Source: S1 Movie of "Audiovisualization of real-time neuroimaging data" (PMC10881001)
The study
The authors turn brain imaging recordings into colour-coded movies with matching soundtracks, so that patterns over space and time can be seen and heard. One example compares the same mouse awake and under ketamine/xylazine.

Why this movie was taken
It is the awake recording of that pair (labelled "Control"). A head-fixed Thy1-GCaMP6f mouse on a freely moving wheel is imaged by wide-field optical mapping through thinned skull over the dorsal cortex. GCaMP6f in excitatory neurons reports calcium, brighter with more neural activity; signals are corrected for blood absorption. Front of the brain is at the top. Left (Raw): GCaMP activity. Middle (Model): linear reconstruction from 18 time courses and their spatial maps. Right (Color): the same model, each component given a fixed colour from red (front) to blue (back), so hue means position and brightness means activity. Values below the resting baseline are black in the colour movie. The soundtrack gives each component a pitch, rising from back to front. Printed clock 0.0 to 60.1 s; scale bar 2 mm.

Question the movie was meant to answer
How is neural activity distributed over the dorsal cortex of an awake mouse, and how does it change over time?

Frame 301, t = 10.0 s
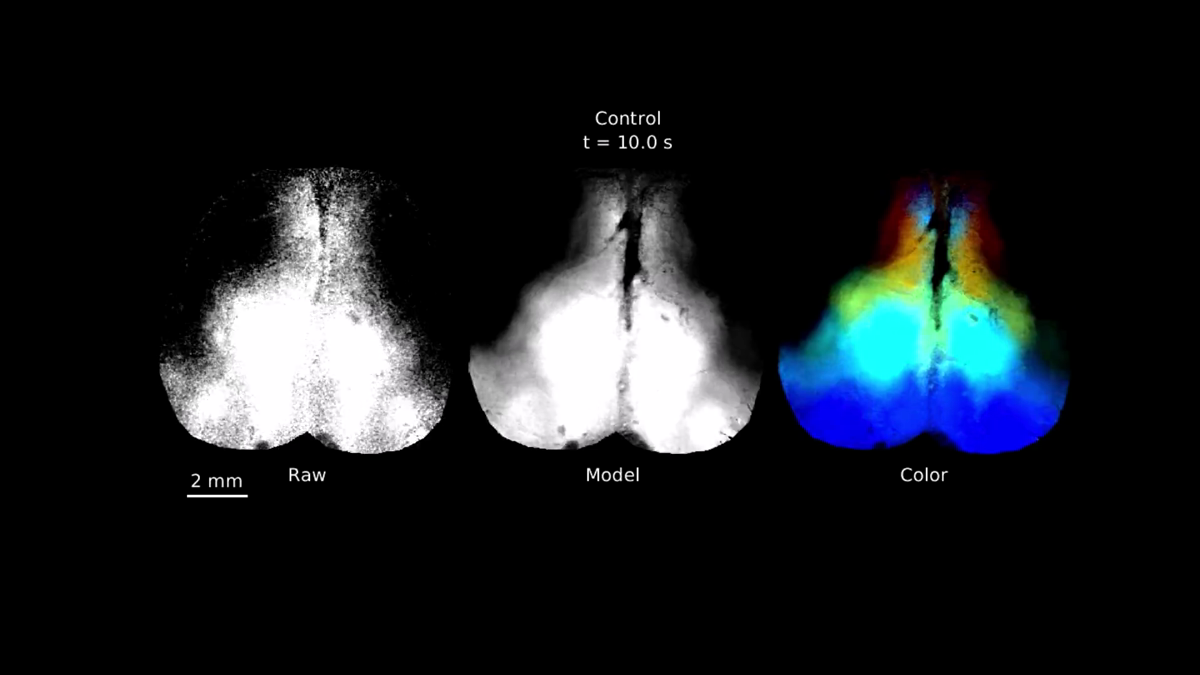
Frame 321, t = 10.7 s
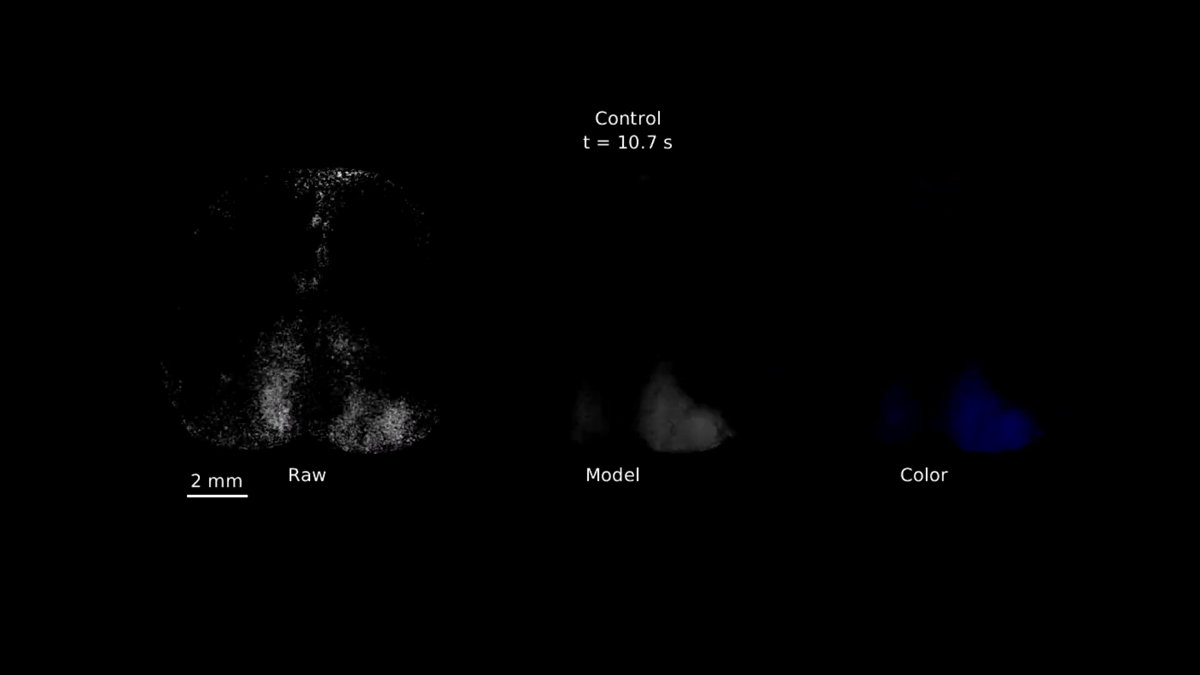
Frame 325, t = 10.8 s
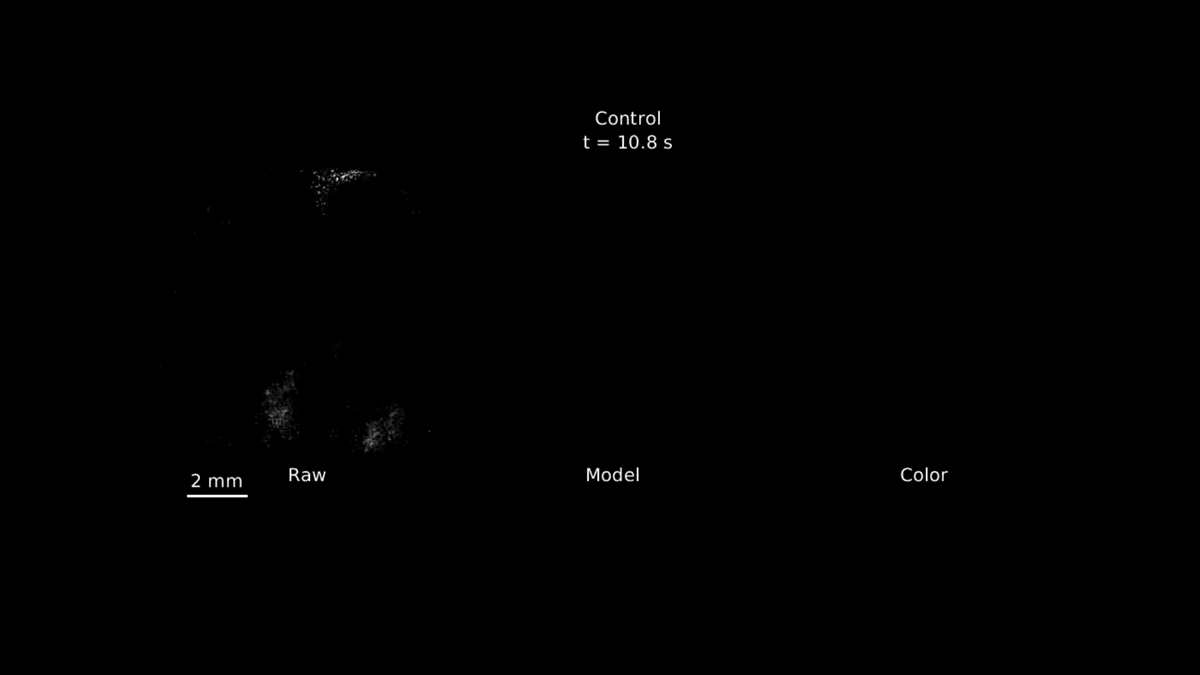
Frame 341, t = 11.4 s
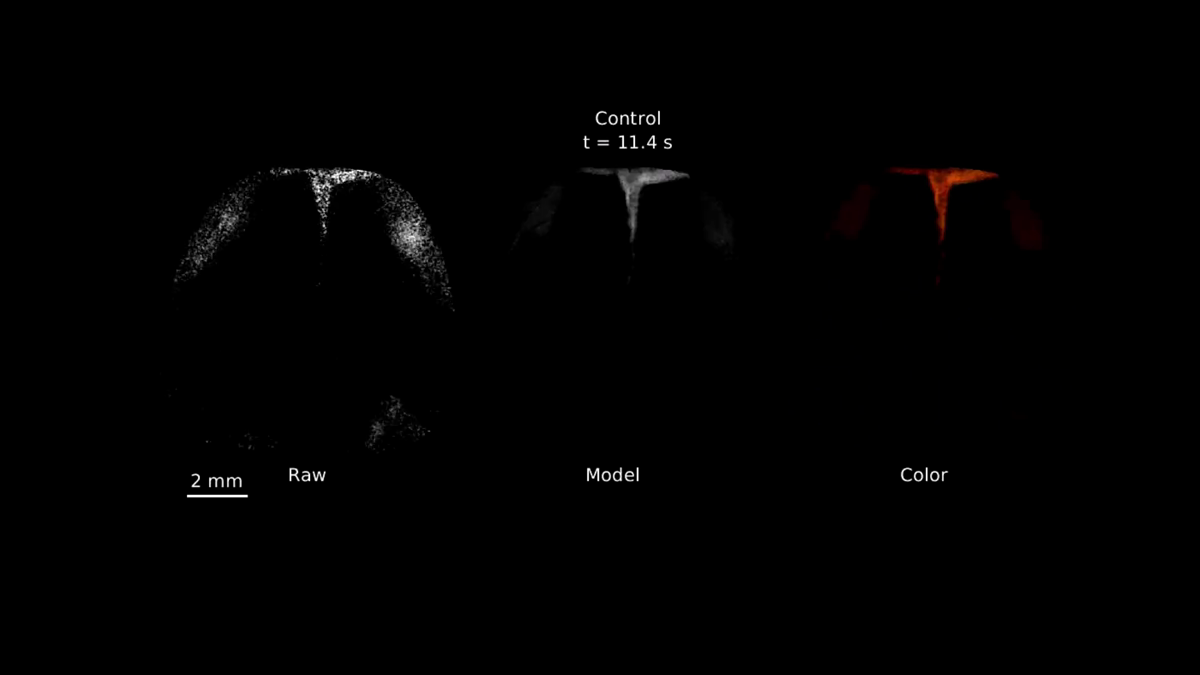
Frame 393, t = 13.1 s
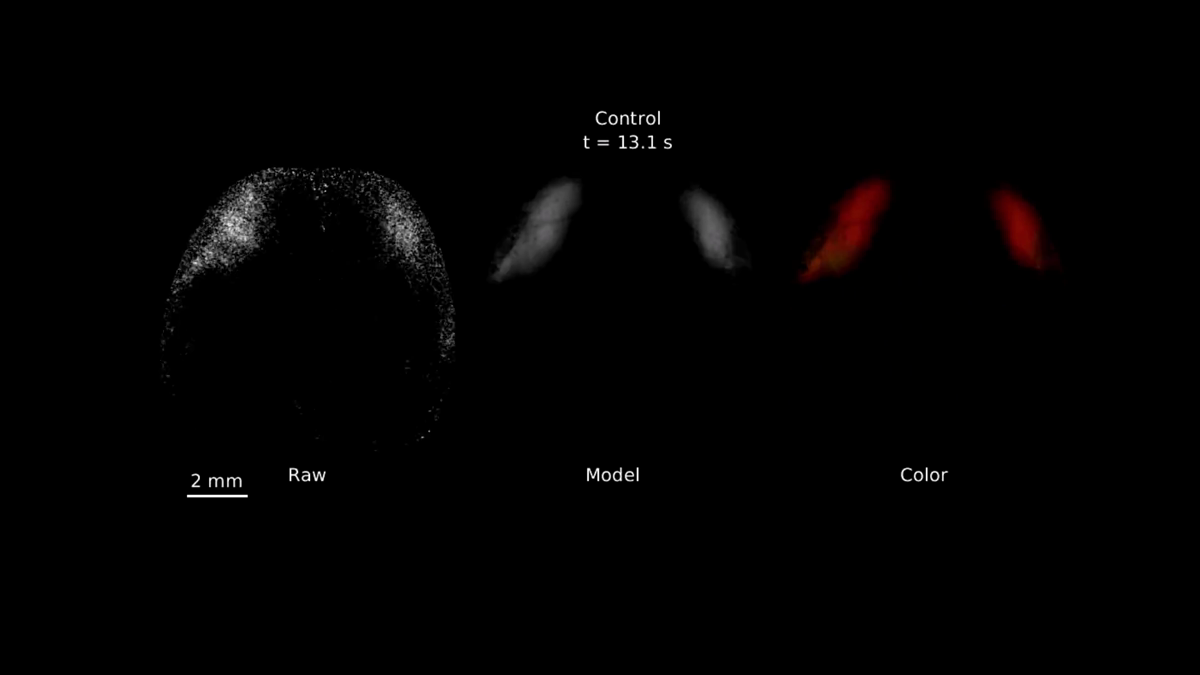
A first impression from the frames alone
Barrel cortex falls to near baseline in all four large posterior activations. Seen, with the later events taken from the notes: medial parietal and visual cortex activate on both sides at 10.0, 17.5, 39.9 and 56.8 s, and each time barrel cortex falls to near or below baseline while medial parietal activity persists; at 10.3 s lateral parietal cortex is dark beside strongly active medial parietal cortex. Established knowledge: barrel neurons in other mice fire more during running (PMC6565743), so a population drop is unexpected if these are running bouts. Inference: inhibition between body and whisker representations, a pause in whisking, or a haemodynamic overcorrection could each produce it.

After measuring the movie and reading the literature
Whisker cortex darkens as posterior cortex flares
In one minute from one awake mouse, both whisker (barrel) areas usually light up shortly before a burst of activity in the middle and back of the cortex and go dim within half a second of it; the second mouse showed this fall at only 1 of 10 such bursts, so it is not a general rule.

Two limits come first. The cause cannot be tested in this movie, which has no wheel, whisker, reflectance or electrical record; and the one other awake movie does not repeat the pattern as a rule.

What is seen is solid for this one mouse and one minute. In 4 of 4 large posterior activations both barrel cortices are near baseline within half a second while medial parietal cortex remains bright. In 2 of the 4 barrel had already fallen at onset, so "falls at onset" is too strong. Darkness alone means little, because barrel is dark in 48% of frames, but the fall after posterior peaks is deeper than in any of 421 time-shifted controls, while frontal cortex is normal. Lateral face cortex falls as well.

The pattern is a sequence. Across 19 medial-parietal peaks, barrel is lower after than before in 17; the whole sequence, barrel raised and then dark, appears in 10. Barrel leads by about 0.7 s. Simple decay of barrel's own burst does not account for it easily: with barrel history held constant, posterior activity still predicts a lower barrel, and 16 of 19 events lie below history-matched moments, although that matching is coarse. Under ketamine, with the same mouse and pipeline, barrel and parietal cortex rise together (correlation 0.78 at zero lag), so the processing does not create the opposition.

Against generality, in S4 barrel drops from activity in only 1 of 10 posterior onsets, stays dark in one more, and remains raised in 8. On average barrel there is higher during movement and positively correlated with parietal cortex. S4 barrel signal is also low when local blood volume is high (rho about -0.5), which keeps residual blood contamination alive, although the S1 fall looks too fast for it.

The likeliest reading, at 0.45, is a real fall in barrel population activity during brief movement or arousal bouts. The nearest paper opened, PMC5883328, already shows barrel hyperpolarisation with running in voltage imaging; PMC6565743 reports the opposite sign in cells. PMC9876570 has barrel leading retrosplenial cortex around hippocampal ripples. What is left as new is the sub-second order, in one animal. Inhibition between body maps and a whisking pause remain untested.

The source paper never comments on it, but Fig 2C plots the 10.0 s event unclipped: barrel bumps and sinks as medial parietal peaks, followed by a trough shared by nearly all areas. The deposited data could measure the true depth; uncorrected fluorescence with whisker video could test the cause.

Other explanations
(a) Decay or alternation after barrel's own burst, with no link to the posterior event: 0.25. For: 14 of 19 peaks follow a raised barrel; 2 of the 4 large events begin after barrel has already fallen; Fig 2C shows the barrel trace past an earlier peak. Against: the history-adjusted and matched tests above. After 7 bursts without a parietal event barrel stays at 38-111 for 2 s; after 11 with one it reaches about 5-10, but those groups are selected by outcome.
(b) Residual blood signal: 0.2. For: in S4 barrel GCaMP is negatively related to barrel HbT (rho -0.51 with HbT leading by 0.3 s, -0.41 at zero lag), and barrel stays high in runs with low HbT but low in runs with high HbT. Against: the S1 fall takes 0.1-0.4 s, while HbT lags GCaMP by about 1.3 s in S4 parietal cortex. A blood rise would darken through under-correction; the proposed overcorrection needs a local blood-volume fall. Not testable in S1.
(c) Clipping, ROI placement or chance: 0.1. Shifts, ROI displacement and the ketamine control speak against; one minute of autocorrelated data remains.
(d) Inhibition between body and whisker maps, or a pause in whisking: possible mechanisms of the main explanation, both untested.

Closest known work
NEAREST, PMC5883328 (passages opened): wide-field voltage imaging, 14 mice for barrel; barrel cortex is hyperpolarised with running while limb and auditory cortex depolarise and V1 is biphasic. Same: barrel falls while limb or visual areas rise. Differs: measured running, membrane potential. Left as new here: only the sub-second order (barrel first, then posterior, then barrel dark), in one mouse.
PMC6565743 (passages opened): barrel layer 2/3 and 5 calcium increases during running; opposite sign.
PMC10592480 (passages opened): same laboratory; hindpaw and initial visual activation at locomotion onset, fluctuations reduced elsewhere; no barrel decrease in the passages read.
PMC10120783 (passages opened): lateral parietal nodes, likely barrel, modestly raise functional connectivity at walk start; no decrease in the passages read.
PMC9876570 (passages opened): around awake hippocampal ripples glutamate rises in barrel before retrosplenial cortex. Same: barrel leads retrosplenial. Differs: glutamate, and no subsequent barrel fall in the passages read.

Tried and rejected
Model-fitting artefact: rejected, Raw matches Model. ROI placement: nine shifts agree. Chance: shift tests. Pipeline forcing: rejected by ketamine control. Barrel-only drop: rejected, lateral face cortex falls too. Simultaneous seesaw: rejected, zero-lag correlation is +0.14. General rule of awake running: rejected by S4. S3 not opened (field about 1 mm, no parietal view). Soundtrack not analysed. Reflectance, whisker, wheel and electrical tests could not be run for S1.

